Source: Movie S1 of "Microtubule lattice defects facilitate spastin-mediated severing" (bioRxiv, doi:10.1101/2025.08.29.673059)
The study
The authors use purified proteins in vitro, with no cells, to ask whether defects in the microtubule lattice affect severing by spastin, an ATP-using enzyme that removes tubulin from microtubules. Microtubules are grown from porcine brain tubulin with GMPCPP, a slowly hydrolysed GTP analogue, under conditions chosen to give few or many defects.

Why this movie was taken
It is the dye-swapped control for a two-colour assay. Cyan: Atto647-labelled microtubules grown slowly (28 °C, 5 h, few defects). Magenta: rhodamine-labelled microtubules grown rapidly (37 °C, 30 min, many defects). Both are held on one glass surface by anti-tubulin antibodies and imaged by two-colour fluorescence (TIRF) at 28 °C after human spastin (apparently 14 nM) and 1 mM ATP are added. Spastin itself is not labelled here. The printed clock, read as min:s, runs from 06:38 to 49:58, about 10 s per frame. It is unsure whether its zero is the spastin addition. The length of the scale bar is not stated.

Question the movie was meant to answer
How do the two microtubule populations behave over time with spastin, and do they differ when the dyes are swapped?

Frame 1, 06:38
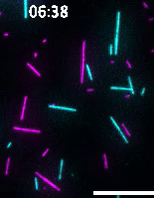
The system is a set of stabilised microtubules facing a severing enzyme, with no cell around them. Each microtubule is a hollow tube of αβ-tubulin dimers, and GMPCPP hydrolyses so slowly that the tubes should not undergo the rapid catastrophes of GDP lattices. From other work, spastin assembles into an ATP-driven hexamer that grips tubulin's C-terminal tails and pulls on them through its central pore, extracting dimers until the damaged wall gives way. A site already missing dimers, or where protofilament number changes, has fewer neighbour contacts and might yield sooner. The experiment tests this by exposing slow-grown, few-defect microtubules (Atto647) and fast-grown, many-defect ones (rhodamine) to the same spastin, with dyes swapped to separate lattice effects from dye effects.

At this point both populations survive as mostly straight, continuous rods, and the longer ones of either type show no clear internal gaps. Extraction may already have begun, since dimer loss too small to break a tube would be hard to see and spastin is unlabelled. The rhodamine population includes more very short pieces; these could reflect many nuclei and brief growth, shearing, or earlier severing, and one frame cannot distinguish them. Breaks opening within rods will indicate severing, whereas uniform fading could also be bleaching.

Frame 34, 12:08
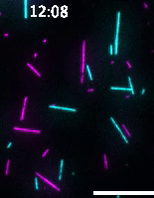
Spastin is probably beginning to breach the fast-grown lattice. The longest rhodamine microtubule, continuous at 06:38, develops a dim notch near one end, faint around 10:18 and clear by 11:18, and it persists at 12:08. A second, upright rhodamine rod thins near its middle from about 10:40 and is visibly notched by 12:08. Bleaching should dim the whole rod, so such local losses suggest dimers leaving one stretch of wall. Neither notch is fully dark: either some protofilaments still bridge it, or the tube is cut across a gap too short to resolve. Antibodies would hold both pieces in line either way. The minutes without a visible break fit gradual extraction; in other work, spastin leaves damage invisible by light microscopy that only sometimes becomes a cut (PMC13229199). The sites may be pre-existing defects, though these are not visible.

A shorter rhodamine microtubule also loses a little length from one end, and a couple of tiny rhodamine pieces fade, which could be disassembly, detachment or bleaching. The Atto647 microtubules show no clear gaps. Two early notches, both in rhodamine rods, fit greater vulnerability of the defect-rich lattice but cannot establish it.

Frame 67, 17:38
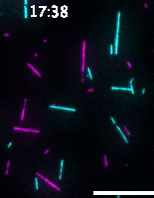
Spastin is now breaking both lattice types, so few defects delay or reduce severing at most; they do not prevent it. Among the slow-grown Atto647 microtubules, one diagonal rod develops a faint notch around 14:00 that opens into a clear gap by about 16:00, and another, at the field edge, notches about a minute later and gaps by 17:38. A third keeps its anchored base while its free part kinks from about 15:58. Probably dimer loss has weakened the wall into a hinge, or the cut piece is held by a remnant or antibody. A short Atto647 rod abruptly loses its tip by 12:28 as a small piece appears beside it, perhaps the severed tip recaptured.

In the rhodamine population, the segment beyond the first notch shrinks to a dim dot, the notched upright rod gaps and thins toward its upper end, and a shorter rod splits in two. New cut ends may lose tubulin readily, through spastin or spontaneously. Several tiny rhodamine pieces shorten or vanish; intact rhodamine rods also dim somewhat, so bleaching or an optical change may add to this. Several long rods of both types remain unbroken, so no clear difference can be claimed yet.

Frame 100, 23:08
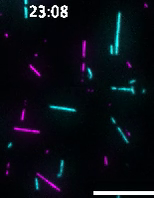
Spastin continues to cut both lattices, and the cut ends keep losing tubulin. The longest rhodamine microtubule weakens at a second site, clear by 18:38 and nearly open by about 20:38, and this gap then widens to 23:08. Its remaining segments stay bright, so bleaching cannot explain the gap. Tubulin is probably leaving the new ends, extracted by spastin or dissociating without their neighbours. All rhodamine rods brighten together at 17:48, an optical or display step and not polymer gain. Other rhodamine pieces split into dots or shorten, and the segment beyond the gap in another rod nearly vanishes. A rhodamine dot that appears on empty surface by 20:58 and stays is probably a cut fragment caught by antibody.

The slow-grown Atto647 microtubules fail too. The kinked piece swings away from its base by 21:28, supporting a weakened hinge that finally gave way. Two others bend near one end from about 21:18 to 22:18, probably because dimer loss softened the wall there. The rod beside the kinked one gaps between 22:18 and 22:58.

Rhodamine rods have lost about a third of their starting length and Atto647 rods about a tenth, but few rods contribute. Two long rods of each type remain unbroken, so susceptibility also varies within each population.

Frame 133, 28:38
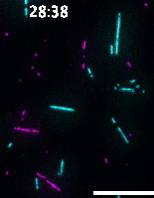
Spastin has now breached both rhodamine microtubules that had been the longest unbroken ones, while the two long Atto647 rods still show no clear gap. The diagonal rhodamine rod dims locally by 23:58 and gaps around 24:38; by 25:58 its shorter piece has tilted out of line, so little still joins them. The horizontal one notches around 25:48. A shorter rhodamine rod, whole at 23:18, is in two 10 s later, and both pieces shrink to dots. That break looks abrupt, but hidden dimer loss probably preceded it. An upright rhodamine remnant bends from about 23:28 and is split by 27:48, so softening before failure is not special to slow-grown lattice. Unbroken rhodamine stretches dim only about 5-20%, so bleaching adds little to this loss.

The Atto647 microtubules fail too: two bent regions detach by about 25:58, supporting bends as weakened hinges, and a severed end piece splits into dots by 27:38. Yet the gap in the diagonal Atto647 rod barely widens, and the central intact rod loses only a little from one end. Rhodamine rods are down to roughly half or less of their starting length, Atto647 rods to about four-fifths. Fast-grown fragments thus seem to erode faster, perhaps because their defects offer spastin more weak points, though few rods are compared.

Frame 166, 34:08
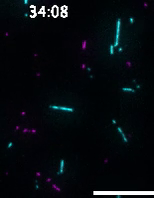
Spastin is now dismantling the long rhodamine microtubules while also breaching the Atto647 rods that had held out. The horizontal rhodamine rod opens a gap near one end by 28:48, its end piece tilting away, and is a row of dots by 34:08; the diagonal one breaks again by 31:38, when a middle piece swings out of line. Multiple breaks along one tube fit a lattice with many weak points, though severing at random places would also scatter them.

The longest Atto647 microtubule is cut near its upper tip by 29:48, bends near its lower end at 30:38, forms a sharp hook by 31:18 and has dropped that piece by 32:18. The new end bends in turn by 32:48, so weakening into a hinge and then breaking seems to repeat inward. A fragment appearing nearby in the 34:08 frame probably drifted in from solution. One short Atto647 rod, already trimmed at both ends, is still a rod at 30:38 and two faint dots at 30:48, so slow-grown lattice can also collapse within seconds once weakened. Another low in the field separates into two dots by 30:48. The central Atto647 rod now shows faint internal dimming, perhaps an incipient breach, yet it remains largely continuous. Even so, about half the Atto647 length remains, against less than a third of the rhodamine.

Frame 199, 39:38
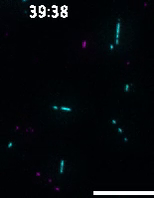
Spastin has now breached the central Atto647 microtubule, the last long slow-grown rod without a gap. Its faint internal dimming was indeed an incipient breach: it opens by 34:58 and widens slowly, and the outer tip dot disappears between 38:38 and 39:38. The longest Atto647 rod loses its hooked end by 34:58, becomes beaded and notches near that end by 38:38, probably because dimers are leaving several stretches of wall before any one fails. The short rod beside it, intact until about 37:00, is cut by 37:28 and keeps only its upper half. The diagonal Atto647 rod breaks again by 34:58, and its pieces erode to dots. The short horizontal rod holds until 39:08, dims, and by 39:28 is a shorter, upright piece, probably a remnant swinging about one remaining antibody attachment. The fragment seen at 34:08 is gone 10 s later, so it was only passing.

Rhodamine lattice survives mainly as fading dots. The last short piece of the longest rhodamine rod dims but shortens little, so fast growth does not doom every segment. About a third of the Atto647 length remains against little rhodamine, consistent with slower destruction of low-defect lattice.

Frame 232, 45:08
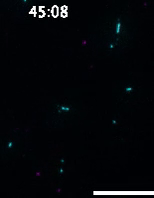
Spastin is now finishing off the slow-grown lattice too, reducing most Atto647 rods to short segments or anchored dots. The longest one erodes gradually through its beaded end, and by 45:08 that stretch is almost gone while the rest stays bright. This fits several neighbouring stretches having already been thinned. The lower upright rod, whole at 40:38, breaks by about 41:00 and loses its middle, leaving a dot near each original end, probably held by antibody. In the central rod, the smaller piece disintegrates by 42:18 and the larger one begins to notch from about 44:00. One of the diagonal rod's three remnants shifts sideways before vanishing by 42:48, and another fades out by 45:08.

The upright remnant dims from about 41:08, brightens again at a slant by 41:58 and lies horizontal by 43:08, so it is seen turning about one attachment; it probably tilted out of the thin TIRF field in between, since bleaching would not reverse. A small rhodamine fragment appears at 42:28 and shifts before settling, probably caught from solution.

The resistant rhodamine piece loses one end between 40:38 and 41:28, so its survival was only a delay. Atto647 polymer still outlasts rhodamine, but both populations are heading toward the same end.

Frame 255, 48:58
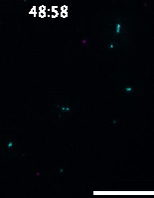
Spastin's work is nearly complete, and the remaining slow-grown lattice now disappears piecemeal. The notch in the larger central Atto647 piece deepens until, by about 46:58, only two separate, dimmer dots remain, so that breach went through to the same end as earlier ones. The two anchored dots left by the lower upright rod dim gradually, and one drops out by 48:38, probably because it lost its last lattice or came off its antibody. The last dot of the diagonal rod fades mostly by 46:58 while the nearby horizontal remnant stays bright, which favours tubulin loss over bleaching alone.

The longest Atto647 segment loses its faint beaded ends but its core shortens little, and the short rod at the field's side keeps its length. These stretches may be sturdier or well anchored, though waning spastin or ATP could also slow erosion. The rhodamine dots fade unequally: the last piece of the longest rod holds steady from about 48:00, a dot low in the field drops by about a third around 48:20, and the dot at the diagonal rod's lower end, dimming since about 45:00, is not visible at 48:58. Bleaching alone should dim them alike, so individual fragments are probably losing tubulin or tilting. Atto647 still supplies the only recognisable rods.

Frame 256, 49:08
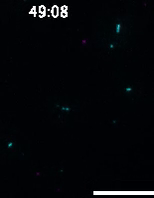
Spastin's remaining targets barely change over these 10 s, as expected when dimers are removed gradually and visible failures are minutes apart. The few short Atto647 rods keep their length and brightness, and the two dots left by the last breach of the central rod stay in place, so antibody still holds both fragments.

The clearest difference is in the surviving Atto647 dot of the lower upright rod, which loses about a third of its brightness while the nearby short rod stays bright. This continues a steady fall under way since about 48:00, so it is more likely a remnant giving up its last tubulin than a flicker, although slow tilting out of the thin TIRF field is also possible. General bleaching would not single it out. The faint rhodamine dot near the lower edge is visible again in its former place after dropping out for one frame. It is the remnant of the diagonal rhodamine rod's lower end, so its loss at 48:58 was not lasting and no new fragment needs to have landed. Neither change alters the earlier picture: Atto647 polymer outlasts rhodamine, though little of either remains.

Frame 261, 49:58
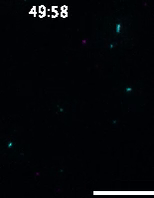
Spastin's work goes on to the last frame, with another slow-grown remnant collapsing. The two touching Atto647 dots, probably left by the central rod's last breach, hold until 49:38. By 49:48 the outer one is gone, and by 49:58 a dimmer dot remains, slightly displaced away from the lost side. Nearby Atto647 rods stay bright, so bleaching alone is unlikely. The lost dot probably gave up its last lattice or came off its antibody, and the survivor may have pivoted on its own attachment.

The low Atto647 dot stays dim, so its earlier loss was lasting. The faint rhodamine dot near the lower edge stays steady where the diagonal rhodamine rod once ended, so antibody probably still holds that last piece.

Overall, both lattices succumb, but the slow-grown population lasts longer: rhodamine rods typically fall to half their starting length at about 24-26 min on the clock, Atto647 rods at about 36 min. The longest rod of each type began equally long, yet they reached half near 25 and 38 min, so starting length alone does not explain the difference. That fits defects speeding severing, and the unswapped experiment is needed to exclude a dye effect. One field with few rods limits the comparison here.

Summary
Spastin, powered by ATP, probably pulls tubulin dimers out of GMPCPP-stabilised microtubules until the wall fails. The enzyme and individual dimers are unseen, so its action is read from lattice loss. At 06:38 both populations are mostly continuous rods. Two rhodamine (fast-grown) microtubules notch first, faintly from 10:18-10:40; Atto647 (slow-grown) rods notch from about 14:00 and gap by 16:00. New ends then erode, gaps widen and fragments shrink to dots, probably held by antibody. Rods of both types kink or bend before losing a piece (Atto647 from 15:58, again 30:38-32:48; a rhodamine rod from 23:28), as expected of a weakened wall acting as a hinge. The last two long rhodamine rods fail between about 24:00 and 28:48 and are dots or short pieces by 34:08. The central Atto647 rod opens by 34:58, and the longest erodes through a beaded end. By 49:58 a few short Atto647 segments and faint dots of both types remain.

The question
Largely answered for this field. Spastin destroys both populations, but slow-grown (Atto647) rods outlast fast-grown (rhodamine) ones. Among 18 trackable rods, the typical rhodamine rod is down to half its starting length by about 24-26 min on the clock and the typical Atto647 rod by about 36 min. At 28:38 roughly half or less of the rhodamine length remains against about four-fifths of the Atto647; at 34:08 it is less than a third against about half. The longest rods, equally long at the start, reach half near 25 and 38 min, and the short rhodamine rods also fail before the short Atto647 ones, so starting length is not the whole explanation. Onset differs by only a few minutes. Gaps beside bright segments show real severing, and unbroken rhodamine stretches dim little up to about 28 min, so bleaching cannot account for the difference, though it may add to the late fading of dots. Rods vary: two long rhodamine rods outlasted several short Atto647 ones. Whether the order survives the dye swap needs the unswapped experiment, and defects are not seen directly.

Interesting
1. Rods of both types bend before breaking. Dimer loss may soften the wall locally before failure, or a cut piece may hang from a remnant or antibody. The sequence is clear; the mechanism is moderately likely. Test: apply gentle flow to measure stiffness, and image spastin and lattice by cryo-EM at bends.

2. A very short Atto647 rod at the field's side survives from 06:38 to 49:58 with little loss, while a somewhat longer one, already trimmed at both ends, goes from rod to two dots within 10 s (30:38-30:48). Survival may reflect few defects, dense antibody or chance; low confidence, as these are single cases. Test: vary antibody density and track many rods of matched length.

3. Cut rods often leave lasting dots, and one remnant turns from horizontal to upright by 39:28 and back through a slant to horizontal by 43:08. Antibody may shield tubulin from spastin or merely retain fragments. Persistence is clear; shielding is speculative. Test: compare other tethers, such as biotin–neutravidin, and label spastin to see whether it occupies the dots.

